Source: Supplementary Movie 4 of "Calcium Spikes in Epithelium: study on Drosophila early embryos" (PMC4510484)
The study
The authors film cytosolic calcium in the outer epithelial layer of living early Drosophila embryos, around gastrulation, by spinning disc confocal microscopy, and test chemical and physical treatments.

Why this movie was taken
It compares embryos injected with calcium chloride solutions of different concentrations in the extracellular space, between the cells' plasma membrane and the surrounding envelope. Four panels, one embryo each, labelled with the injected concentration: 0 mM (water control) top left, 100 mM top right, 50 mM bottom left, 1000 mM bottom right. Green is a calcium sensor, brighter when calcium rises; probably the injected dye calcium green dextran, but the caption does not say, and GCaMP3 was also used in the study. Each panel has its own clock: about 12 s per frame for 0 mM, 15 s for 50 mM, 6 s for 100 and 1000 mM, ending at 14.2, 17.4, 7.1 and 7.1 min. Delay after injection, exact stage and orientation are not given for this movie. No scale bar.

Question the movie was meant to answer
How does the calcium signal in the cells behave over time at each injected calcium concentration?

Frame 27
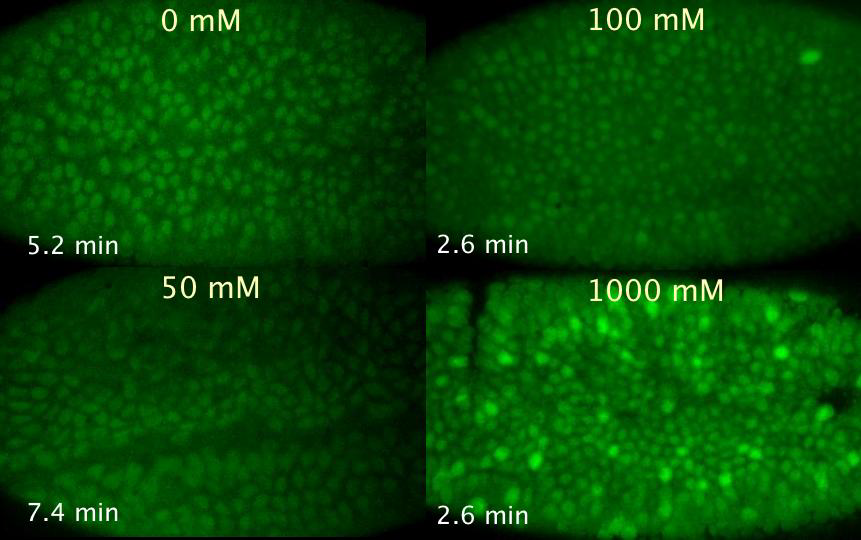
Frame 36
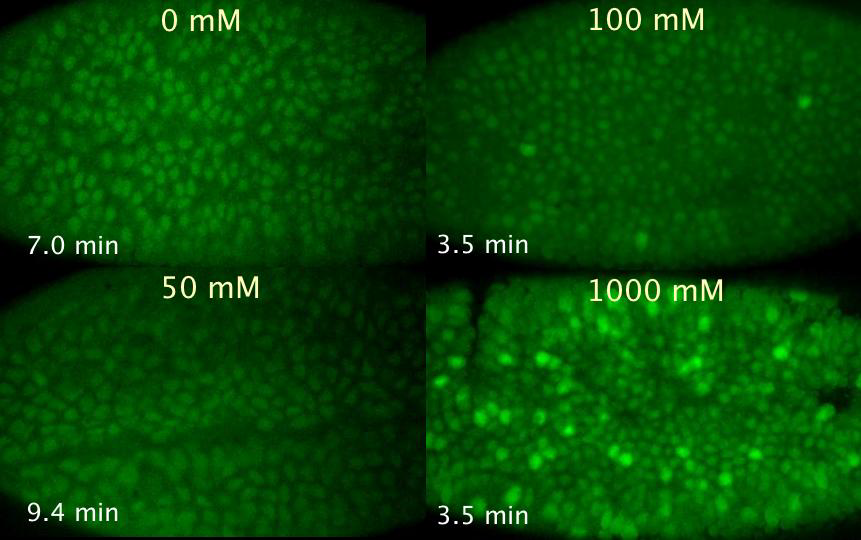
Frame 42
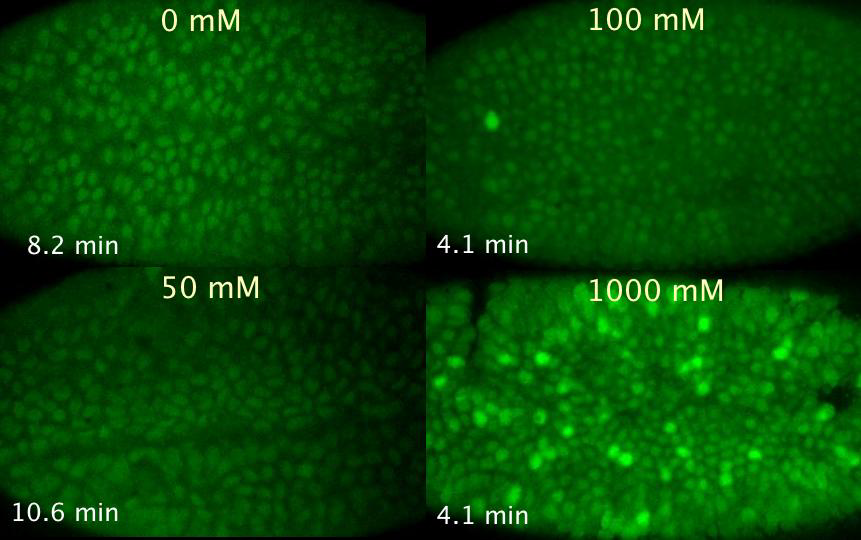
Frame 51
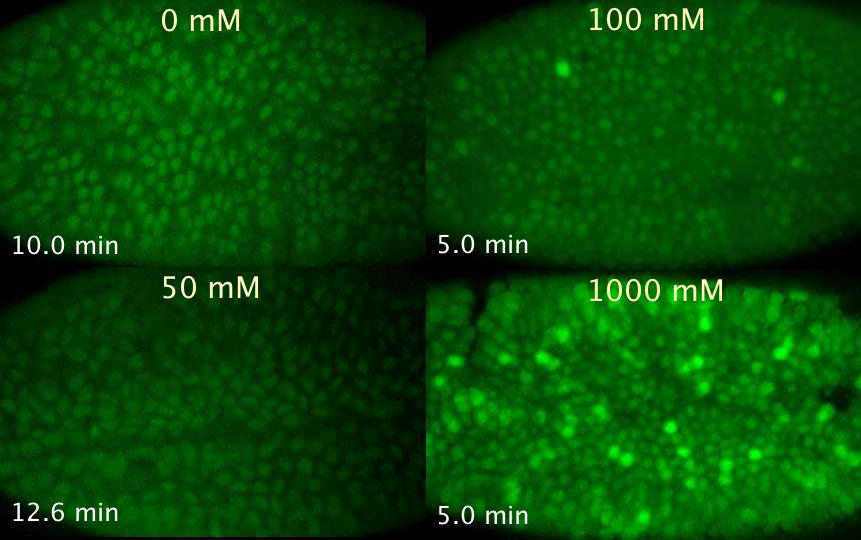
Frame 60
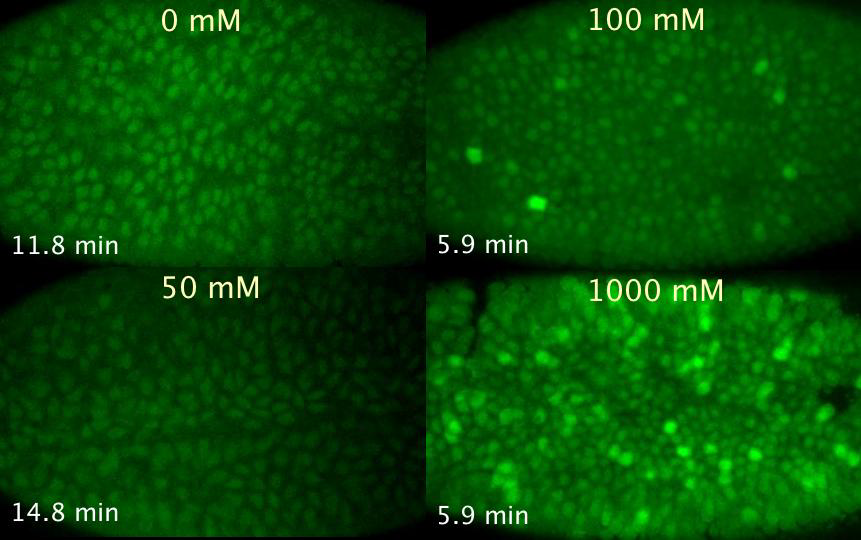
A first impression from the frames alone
Neighbouring cells near the cleft change from compact bright spots to larger, pale, rounded profiles, possibly a mitotic domain. Seen: a tight group brightens together at about 2.8 to 3.2 min. From about 4.2 to 6.0 min several adjacent profiles in the same area look larger and rounder, evenly filled and separated by dark lines, unlike the small nucleus-like spots elsewhere. Known: cells at gastrulation enter mitosis in local synchronous groups, including near the cephalic furrow; they round up, and nuclear envelope breakdown would release a nuclear-enriched sensor into the whole cell. Inference: some grouped 'calcium rises' at 1000 mM may be mitotic rounding, sensor redistribution or a mitosis-linked calcium change, not simple influx. Osmotic or injury-induced swelling is the main alternative. The later profiles may not be the same cells as the early group.

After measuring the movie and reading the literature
Neighbouring cells light up; no division shown
In a fly embryo given a lot of calcium, a few neighbouring cells near a fold brighten one after another; five of the seven look modestly larger later, but none doubles in size or clearly divides, and the cause of the enlargement is unknown.

First, what cannot be tested: the movie has no chromatin marker, membrane marker or calcium-insensitive channel, one plane, and no stated stage. Mitosis can be called unsupported, not refuted.

The reader saw a tight bright group near the deep cleft of the 1000 mM embryo, then larger pale rounded cells. Both are present. The tissue hardly drifts, so cells can be followed. The pale cells are mainly B1, B2, C1 and C2, beside the early group A1-A3 rather than the same cells. They brighten at different times: steepest rises fall at frames 2, 27, 29, 31, 42 and 56, with B1 slow.

Do cells enlarge? My first answer was essentially no, and it needed correction. Skipping directions that touch a neighbour, 5 of 7 cells grow by 19-51% (A1, A3, B1, B2, C1), two do not, and an isolated control cell is unchanged. B1 depends on method: +2% by watershed. Elsewhere in the panel, 32 sustained events have a median ratio of 0.99, so growth is uncommon; yet the near-cleft cells found blindly (n=5) do not differ significantly (p=0.14), and the p=0.04 for all seven follows selection by eye. No cell doubles (0 of 8), although mitotic cells more than double apical area by anaphase. That comparison is imperfect, because dye profile is not membrane area.

Is this only dye leaving the nucleus? Signal against the local surround rises in 8 of 8 cells, by 26-94% within 9 px. Redistribution in the plane would conserve it. That the gain is calcium is inferred.

The best account is prolonged calcium rises in neighbouring cells, with a modest enlargement whose cause is open: swelling or injury at 1 M, a change in height or focus, or, less likely, rounding for division. The source paper shows that spikes fill the cell (Fig 2) and sometimes reach neighbours (Fig 1D), but also that cell area does not change in 30 spikes, so the enlargement is not explained by it. Spread from cell to cell is not shown: neighbours are no closer in time than chance.

B1 is the best mitosis candidate: slow, oval, later two-lobed. One lobe stays still while another appears beside it, which fits a neighbour better than separating daughters, but this is ambiguous.

A side result: 54% of 39 early events at 1000 mM outlast 90 s, against 0 of 20 at 100 mM, while Fig 8C shows nearly all below 90 s. With one embryo per dose it is only a lead.

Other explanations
1. Swelling or leakage from 1 M injection, or injury, with calcium entry: about 25%. For: local enlargement in 5 of 7, long events, distorted tissue. Against: A2, C2 and D do not enlarge; no damage dye.
2. Mitotic rounding: about 8%. For: enlargement in 5 of 7; domains flank the cephalic furrow (opened); B1 is slow, oval and two-lobed. Against: 0 of 8 double, whereas dividing cells more than double apical area by anaphase (that is membrane area, not dye-profile area, and anaphase might not be reached in the movie); staggered onsets; no clear division. Cleft identity and stage unknown.
3. Dye redistribution from nucleus into cell alone: about 2%. Against: local signal rises in 8 of 8. Movement in z is not excluded.
4. Focus, merging or compression explaining the enlargement: part of the 65%. A slow local change in height would do it. Neighbour contact was skipped in a check and growth remained in 5 of 7, so merging alone is insufficient.

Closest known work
Nearest, opened: PMC4510484 (source). Same: calcium rises in single cells and in groups of neighbours, CaCl2-induced. Differs: no area change, shorter events. Left as new: modest late enlargement near the cleft in 5 of 7 cells of one embryo, and long events at 1 M; neither has a shown cause.
PMC12527948 (opened, passages): mitotic cells round apically and more than double apical area by anaphase; first head domains 20 min after gastrulation; no calcium.
PMC9262390 (opened, passages): MD5 just anterior to the cephalic furrow; no calcium.
PMC5317010 (opened, passages): spikes in local groups of neighbouring cells in wing discs.
PMC3629559 (abstract only): wound calcium flash over several cell rows via gap junctions.
No match in searches for calcium rises at mitosis in this tissue.

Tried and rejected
Half-height area without watershed: merged neighbours up to about 500 px, discarded. Movie 3 as a live mitosis reference: ventral nuclei look rounder and then vanish by eye, but measured contrast barely changes (0.088 at frame 18, 0.069 at frame 25) and focus may shift; not used. Neighbour-timing shuffle: null, without a positive control. Uncorrected signal-gain test: B1 contaminated by neighbours, replaced by local correction. 'No enlargement', my first reading: withdrawn after checks. Near-cleft nuclear contrast shows no collapse (0.188 at frame 5, 0.165 at frame 55). Drift excluded; no identical consecutive frames.

